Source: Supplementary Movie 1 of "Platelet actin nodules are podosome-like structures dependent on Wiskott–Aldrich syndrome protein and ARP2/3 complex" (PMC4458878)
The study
The authors use electron microscopy, super-resolution and live TIRF microscopy on human and mouse platelets to examine actin nodules, small F-actin-rich structures reported earlier in platelets, and ask how they are organised, how they are regulated and what they do.

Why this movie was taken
It is the basic live recording of untreated platelets. Washed platelets from Lifeact-GFP mice (Lifeact is a 17-amino-acid peptide that labels F-actin) settle onto a fibrinogen-coated glass-bottomed dish. Imaging is by TIRF with a 60x objective, so only F-actin close to the glass is seen, shown as white on black; platelets not yet near the glass are not visible. There is one panel, with three platelets described as representative. One image every 2 s; the printed clock (min:s) runs from 00:00 to 12:20. Scale bar 5 µm.

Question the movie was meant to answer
How does F-actin at the cell-matrix interface change over time in platelets put on fibrinogen, where and when do actin structures appear, and do they change, move or persist?

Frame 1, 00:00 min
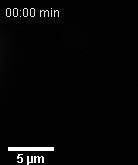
Mouse platelets are about to meet fibrinogen, but none has yet brought detectable F-actin to the glass: apart from a very faint haze at one margin, which can't be assigned to a cell, the field is dark. Because TIRF excites only the lowest 100-200 nm or so, platelets may already be drifting just above, so this shows a lack of contact, not a lack of cells or of actin filaments.

Platelets are small anucleate fragments of megakaryocytes that plug damaged vessels. From other work, a resting platelet is a disc held by a marginal microtubule coil and a spectrin-actin membrane skeleton, with a large reserve of unpolymerised actin. Its integrin αIIbβ3 binds immobilised fibrinogen and signals inward through Src-family kinases and Syk. Downstream, Rho-family GTPases and nucleators such as Arp2/3 drive assembly of filopodia, actin nodules, lamellipodia and, later, contractile bundles that hold the cell against flow.

Lifeact-GFP reports filamentous actin, so each new signal should mean a platelet touching down or building actin at its adhesive face; brightness alone cannot separate the two. The recording asks whether nodules arise early or late, where they form beneath the cell, and whether they persist, move or give way to other structures. This frame is the pre-contact baseline.

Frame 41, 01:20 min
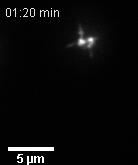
One platelet has landed on the fibrinogen and switched from loose contact to active actin assembly. Its first footprint is already there at 00:04; it shifts by about a micrometre, turns, broadens and then narrows by 00:20, and stays dim until 00:52, as if a disc were rocking on its edge before integrins held it. A compact F-actin focus appeared at 00:54, 50 s after first contact. Short filopodia followed from about 01:04, and by 01:20 the platelet has two bright clusters about 1 µm apart and thin filopodia, the longest reaching about 1.5 µm, in several directions.

That lag followed by a burst fits αIIbβ3 engagement crossing a signalling threshold, though closer apposition to the glass must add to the brightening. The foci are candidate early nodules, probably Arp2/3-built branched actin around clustered integrins; the first precedes the filopodia, so it isn't simply overlapping bundles at a filopodial base, although those could contribute to the later signal. Filopodia probably widen the search for fibrinogen. No lamellipodium is visible yet, so compact foci and then filopodia precede spreading here.

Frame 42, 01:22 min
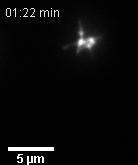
The platelet is extending filopodia while its two F-actin clusters stay in place. Three filopodia look roughly 0.3-0.6 µm longer than 2 s ago, and one about 1 µm long now shows at the base of one cluster. The whole cell and its haze step up together here, a refresh in the video encoding, so this is growth gathered over the preceding seconds rather than a sudden burst. The steadier measure is the best-defined filopodium, which lengthened at about 0.09 µm/s between 01:12 and 01:20.

That pace needs only about 35 subunits per second at each barbed end, readily supplied by the platelet's large pool of monomeric actin, probably delivered by profilin with formins or Ena/VASP. Filopodia waving in and out of the thin TIRF layer could also make them appear or vanish, which probably explains why one beneath the neighbouring cluster has almost gone.

One cluster now resolves into two foci joined by F-actin, but whether the second is new or only better resolved cannot be told. A bead already present on one filopodium is brighter in place, possibly at a new adhesion site.

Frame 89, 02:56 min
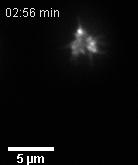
The platelet is starting to spread: after widening slowly until 02:20, F-actin fills in around the filopodial bases and enlarges the compact footprint by about a third in roughly ten seconds, from about 2.7 to 3 µm across and into an irregular, lobed outline. Filopodia lead. One directed away from the clusters lengthens by 01:38, a neighbour joins it by 02:08, and the lobes then advance over their proximal parts. Branched Arp2/3 networks probably push the membrane out between these struts, though a cell body settling onto the glass would also widen the TIRF footprint. No smooth lamellipodial sheet is visible yet.

The foci remodel as this happens. The filopodial bead becomes a strong focus by 01:38, and its site persists with fluctuating brightness. The neighbouring original focus disperses by 01:54, while the other original focus lasts until about 02:35; a new one in the first lobe, bright at 02:40, is gone by 02:56. Some foci thus turn over within tens of seconds, no more stable than the filopodia, one of which lasts nearly a minute. Such turnover fits dynamic nodules, probably balancing nucleation against cofilin-driven disassembly.

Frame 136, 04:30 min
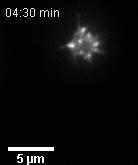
The platelet is consolidating its adhesive face. Low-level F-actin fills the clefts between the lobes, widening the footprint from about 3 to 3.6 µm, while a few crowded clusters give way to roughly eight discrete foci. Membrane advance between filopodia, probably Arp2/3-driven, would close the clefts, as would further settling onto the glass. There is still no smooth lamellipodium.

An interior focus, away from any visible filopodial base, appears by 03:12 at the site of one of the platelet's two original foci, holds its position until 03:58, almost fades by 04:14 and is back at the same site at 04:30. This favours true nodules over overlapping filopodial bundles, and suggests, though doesn't prove, that a lasting adhesion or signalling site re-nucleates actin. Foci also change independently: the pair near the leading filopodium dims between 03:28 and 03:36, while a neighbour stays intense until 04:20, then fades within about 8 s. Such local asynchrony argues against whole-cell lifting. A peripheral focus meanwhile strengthens at the base of a filopodium, probably anchoring it.

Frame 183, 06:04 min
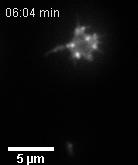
The platelet has largely paused its outward spreading, holding a footprint of about 3.5 µm while it keeps rebuilding F-actin within it. One filopodium invests in reach, growing from roughly 1.3 to 2.9 µm, mostly by 05:32. At 05:16 its shaft broadens into a small, ragged patch that persists at 05:48 and has gone by 06:04. I suspect a brief burst of Arp2/3-driven branching off the bundle, perhaps at a transient adhesion, though local membrane settling could contribute.

Foci differ in lifetime. The interior focus brightens at 04:46 and is lost by 05:16, so its site was not lasting. A focus beside the growing filopodium is bright by 05:02 and stays to the end, over a minute; whether it formed anew or shifted about 0.6 µm from a neighbour is unclear. Another peaks at 05:16, resolves into two, then fades.

About 10 µm away, a faint, elongated patch without foci is probably a second platelet making first contact. Its signal is just detectable at 05:48, resembling the first platelet's early footprint.

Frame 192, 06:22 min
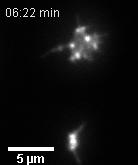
The second platelet is now activating: 20-30 s after its first detectable contact at 05:48, it switches from a dim footprint to vigorous F-actin assembly. A stubby protrusion shows by 06:10, before the compact central focus at 06:16. By 06:22 the platelet has several foci crowded along a 2 µm body and opposed filopodia about 1.5 µm long. The lag and burst repeat the first platelet's behaviour, supporting a threshold in αIIbβ3 signalling, although tighter apposition must again contribute. Here filopodia accompany or slightly precede focus formation. The two-ended layout may reflect an edge-on disc anchoring at both ends, but that is a guess.

The first platelet keeps its area while three major foci hold position throughout, so established nodules can outlast the surrounding remodelling. F-actin builds at the margin beside one of them by 06:20, and a bead re-forms on the long filopodium's shaft from about 06:10, near the vanished patch. That is compatible with renewed branching or re-adhesion there.

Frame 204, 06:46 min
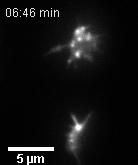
The second platelet is shifting its actin assembly outward and building a new focus on an existing filopodium. Its shaft thickens at 06:34 and carries a distinct focus by 06:38, about 1 µm from the body's still-bright dominant focus. That older focus then fades by 06:46 as the new one intensifies, so the coexisting pair argues for new assembly rather than one nodule sliding. A new filopodium sprouts from this site, reaching about 1.2 µm by 06:42 and 1.6 µm by 06:46, and dim F-actin fills in behind it. Here a filopodium precedes a focus, which then appears to seed another filopodium. A fresh integrin contact probably recruits Arp2/3, with the branched filaments then bundled, though a filopodium swinging down into the TIRF layer could mimic rapid growth.

In the first platelet, one of the three long-held foci disperses after 06:34, while another appears about 0.9 µm away by 06:42 and a marginal cluster brightens. Established nodules are therefore persistent but not permanent.

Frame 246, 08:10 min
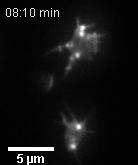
The second platelet is moving from probing to spreading, using its dominant nodule as a fixed base. That focus holds position throughout while a fan of filopodia radiates from it, the longest growing from about 1.7 to 3.7 µm by 07:24, at first near 0.08 µm/s and then more slowly, before it dims and shortens by 07:36. A neighbouring focus, separate by 07:36, is largely lost by 08:00. Dim F-actin meanwhile widens the narrow body into a wedge, and a focus at its far end appears about 07:22 and persists, consistent with a second adhesion site. Arp2/3-driven membrane advance or further settling could explain the widening.

The first platelet sends a filopodium about 2 µm long beside a stable nodule by 07:00, then its shaft thickens and becomes beaded, though F-actin had already gathered at its root, so the filopodium is not clearly the first step. An interior focus shifts outward about 0.4 µm after 07:28 while that nodule stays put, so the cell isn't simply drifting; sliding or asymmetric re-nucleation could explain it.

A third platelet probably touches down at 08:06 as a narrow streak, slides about 1.2 µm toward the first platelet in 4 s, and by 08:10 is a dim, edge-bright patch without foci. That sequence fits a disc landing on its rim and tipping flat.

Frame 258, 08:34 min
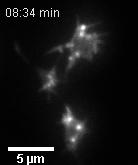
The third platelet has now activated, confirming the faint patch as a cell. It stays dim at 08:14, extends a thin filopodium toward the first platelet at 08:16, forms a focus at one end at 08:18, and by 08:22 has a bright compact core with short filopodia. That core then opens into several linked foci in a body about 2 µm across. From its first contact at 08:06 to a focus takes about 12 s, against about 28 s and 50 s in the second and first platelets. ADP or thromboxane from activated neighbours could prime it, but it also tipped flat sooner, which would engage more αIIbβ3 at once; three cells can't separate these.

The second platelet relocates its nodules around the unmoved dominant one. Its filopodial fan fades as F-actin gathers at one filopodium's base from 08:18. This becomes an intense focus by 08:26-08:30 and supports a filopodium about 1.5 µm long. At the far end, a new focus about 0.7 µm inward coexists with the old one before replacing it, favouring re-nucleation over sliding.

A faint, curved line appearing nearby may be another platelet's edge; it makes no foci.

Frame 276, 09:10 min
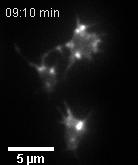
The third platelet is concentrating its scattered F-actin into two foci about 1.1 µm apart, on the side facing the first platelet, while the rest of its body dims. One focus consolidates by 08:46. The other appears by 08:52 with a process that, by 08:58, forms a continuous arc with the first platelet's long filopodium and stays to 09:10. Secreted fibrinogen bridging αIIbβ3 could link them, but TIRF cannot distinguish adhesion from overlap. The faint curved line I suspected was another platelet's edge now joins this focus, so it is more likely a long filopodium of the third platelet.

In the second platelet, the dominant nodule enlarges and brightens while the focus formed by 08:30 disperses, yet that focus's filopodium remains. The first platelet similarly loses the outer of two neighbouring foci by 08:46 as the inner one strengthens. Nodules may compete for Arp2/3 or actin, though independent turnover would look the same. Here, filopodia can outlive the foci at their bases.

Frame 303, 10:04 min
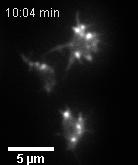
The second platelet is replacing its single dominant nodule with several sites. That nodule splits by 09:20, one part persists, and an opposing focus about 1.2 µm away is clear by 09:22 but nearly gone by 09:46. Meanwhile the nearby filopodium shortens, and a focus grows around its former base from about 09:38 and is strong by 09:50. With the far-end focus also strengthening, sharply by 09:58, and the old nodule weakening into beaded F-actin at the margin, assembly has moved to the cell's periphery, probably at anchoring adhesions.

In the first platelet, a new nodule grows over 1 µm from the persistent pair from about 09:46, while the focus at the long filopodium's base is lost by 10:04 and its filopodium remains.

The third platelet keeps one of its two foci. Its long filopodium thickens, becomes beaded and jagged, and shortens from about 3.5 to 2.6 µm, consistent with side-branching plus retraction. The arc between the neighbours has broken by 09:36, weakening the case for a stable fibrinogen bridge; overlap or a brief contact fits better.

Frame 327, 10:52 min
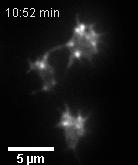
Platelets one and three have reconnected. The third sends a short process from its brightest focus, completing an arc with the first's long filopodium by 10:28 that lasts to 10:52. The focus intensifies as the arc closes, while one at the first platelet's filopodial base, visible from about 10:12, strengthens by the end. Recurrence between foci partly revives the idea of cell-cell adhesion I had weakened at 10:04, though TIRF still can't exclude overlap. The third platelet's jagged filopodium shortens as another grows from its far end, so it may be redistributing its anchors.

In the first platelet, the nodule that arose at 09:46 is gone by 10:20 and an interior focus lives only about 20 s, yet the close pair and an opposite nodule persist, so lifetimes differ within one cell.

The second loses its far-end focus by 10:20. Another disperses between 10:28 and 10:36, leaving filopodia, as a focus appears about 1 µm inward and F-actin fills the adjoining body, probably through renewed branching or closer apposition.

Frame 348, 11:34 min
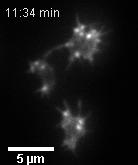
All three platelets keep redistributing nodules while their spread footprints change little. In the first, the close pair gains a third focus between 11:00 and 11:12. The cluster then resolves into three dimmer foci as a new nodule, visible by 11:20 about 0.8 µm away, becomes the brightest by 11:34. That sequence fits local disassembly with re-nucleation nearby, though competition for Arp2/3 or actin remains a guess. The opposite nodule holds its place but weakens.

The second platelet loses its brightest focus by 11:06 as its formerly dominant nodule, which had sunk to about half its contrast, recovers at the same site by 11:04, with a partner about 1 µm away at the base of a filopodium. This pair dominates the cell, suggesting that a lasting adhesion site can be refilled with actin. By 11:28 another focus forms about 1 µm from the lost one, at the base of an existing filopodium, again filopodium before focus.

The third platelet splits assembly between two foci, the original fading, while its far-end focus strengthens with short spikes as the long filopodium there disappears, probably re-anchoring that end. The arc toward the first platelet lasts throughout, now over a minute, although the foci near both ends dim. Strong nodules therefore aren't needed to maintain it; adhesion and overlap both remain possible.

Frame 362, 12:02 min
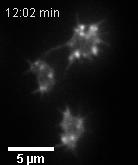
The second platelet has moved its main actin assembly to the opposite end of the cell. Its recently built focus disperses by about 11:44. The paired foci merge and peak at 11:44-11:48, then fade by 12:02, while two new foci rise about 2 µm away from 11:52. A filopodium extends from that end as those near the old sites shorten. This order suits local disassembly plus re-nucleation, with actin recycling possible but unproven.

The first platelet loses its brightest focus between 11:38 and 11:44, so intensity doesn't predict longevity. Marginal F-actin about 1 µm outward strengthens, and a new nodule grows on another margin from 11:44. The opposite nodule, weakening earlier, recovers in place and gains a neighbour at a filopodial base by 11:52; it has held this one site since about 05:02, strong evidence for a lasting adhesion or signalling site that renews its actin.

The third platelet fills its concave side with dim F-actin by 11:52, before a focus forms in its body at 11:58; spreading or settling could do this. The arc thins from about 11:54, and by 12:00 its F-actin can no longer be followed right up to the third platelet, so any contact has loosened, lifted from the glass or ended.

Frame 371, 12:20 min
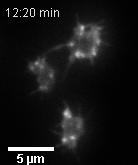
The second platelet is restoring F-actin assembly at the end opposite its recent foci, so the shift I described at 12:02 was not a lasting polarity. At the base of an existing filopodium, a small focus appears by 12:08 and becomes the cell's brightest by 12:20, while the other two foci persist about 2.8 µm away. Again the filopodium precedes the nodule.

The first platelet builds a focus at the base of the filopodium that had formed the intercellular arc, from 12:04, and its own part of that filopodium brightens after its earlier thinning, while the end facing the third platelet stays at background. The actin is therefore gathering at the root, not at a contact; renewed adhesion signalling there or the shaft dropping closer to the glass could explain it. Elsewhere one nodule disperses into ragged marginal F-actin by about 12:16, and another broadens along the edge at 12:20, probably as branched networks spread or rearrange.

The third platelet's interior focus dims as one on the side facing the first platelet strengthens. At the end of the recording, none shows a smooth lamellipodium or obvious stress fibres: nodules are still turning over within nearly constant footprints. Limited lamellipodial spreading is also reported for unstimulated platelets on fibrinogen, where thrombin or manganese restores it (PMC7281675).

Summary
Platelets that touch fibrinogen probably signal through αIIbβ3 to Rho GTPases and Arp2/3, converting monomeric actin into adhesive structures. The movie shows only the resulting F-actin near the glass. The first platelet made a faint footprint at 00:04, then a focus at 00:54 and filopodia from about 01:04. From about 02:20 to 04:30, dim F-actin filled in between its filopodia and widened the footprint from roughly 2.7 to 3.5 µm; the area grew by only about a third more by 12:20. The second platelet, detectable at 05:48, formed foci by 06:16-06:22; the third, visible at 08:06, did so by 08:18-08:22. Each passed from dim contact to a burst of foci and filopodia, then broadened. Foci kept turning over: many lasted well under a minute, but one in the first platelet kept its site from about 05:02 to 12:20, and the second platelet's dominant one from 06:38 to about 12:00. Most stayed within about 0.2 µm while neighbours dispersed or new ones arose about 1 µm away. An F-actin arc intermittently linked platelets one and three from 08:58 and faded near the third by 12:00. At 12:20 nodules were still remodelling, without smooth lamellipodia or obvious stress fibres.

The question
The movie answers this partly. It clearly shows that compact F-actin foci appear within about a minute of visible contact, with or just before filopodia and before spreading (00:54-01:20, 06:10-06:22, 08:16-08:22). They form inside the footprint, at its margin and at filopodial bases (04:30, 08:10). Individual foci are mostly stationary, with lifetimes from about 20 s to over 7 min; some sites fade and relight in place (04:14-04:30, 10:58-11:04). Most apparent moves look like loss plus re-nucleation (06:38-06:46), though some sliding is possible (after 07:28). Nodules as a class persist to 12:20. This movie alone cannot show their nucleators, adhesive function or eventual fate, nor separate assembly from settling. Companion recordings help: in paired TIRF and epifluorescence of one platelet, TIRF signal roughly triples while total signal rises only modestly, so settling contributes much, yet the same foci concentrate in both views. Platelets pretreated with the Arp2/3 inhibitor CK666 stay smooth discs without clear filopodia or comparable foci for up to 10 min. Nodules are known to depend on WASp and Arp2/3 (PMC5274539). Three cells are few.

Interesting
1. Filopodia often precede nodules at their shafts or bases (06:34-06:38, 11:28, 12:08-12:20), and can outlive them (08:58-09:10). Filopodial contacts may seed nodules. I am confident of the order in these cases, but it is not general: the first platelet's first focus came before its filopodia (00:54, 01:04), and an interior focus formed away from any filopodium (03:12). Tracking many cells with integrin and Arp2/3 reporters, with and without Arp2/3 or formin inhibitors, would test it.

2. A few sites outlast the rest by minutes and refill after fading (first platelet, 05:02-12:20; second, 06:38-12:00). I am confident that the sites persist; that a lasting integrin cluster holds them is a guess. Two-colour imaging of F-actin with αIIbβ3 or talin, with photobleaching of single nodules, would show whether the adhesion stays while its actin turns over.

3. The lag from visible contact to the first focus falls from about 50 s to 28 s to 12 s in successive platelets. Secreted ADP or thromboxane may prime late arrivals, but the third also tipped flat sooner, and three cells cannot decide. Measuring many lags against neighbour distance and landing posture, with apyrase, P2Y12 blockade or aspirin, would test it.

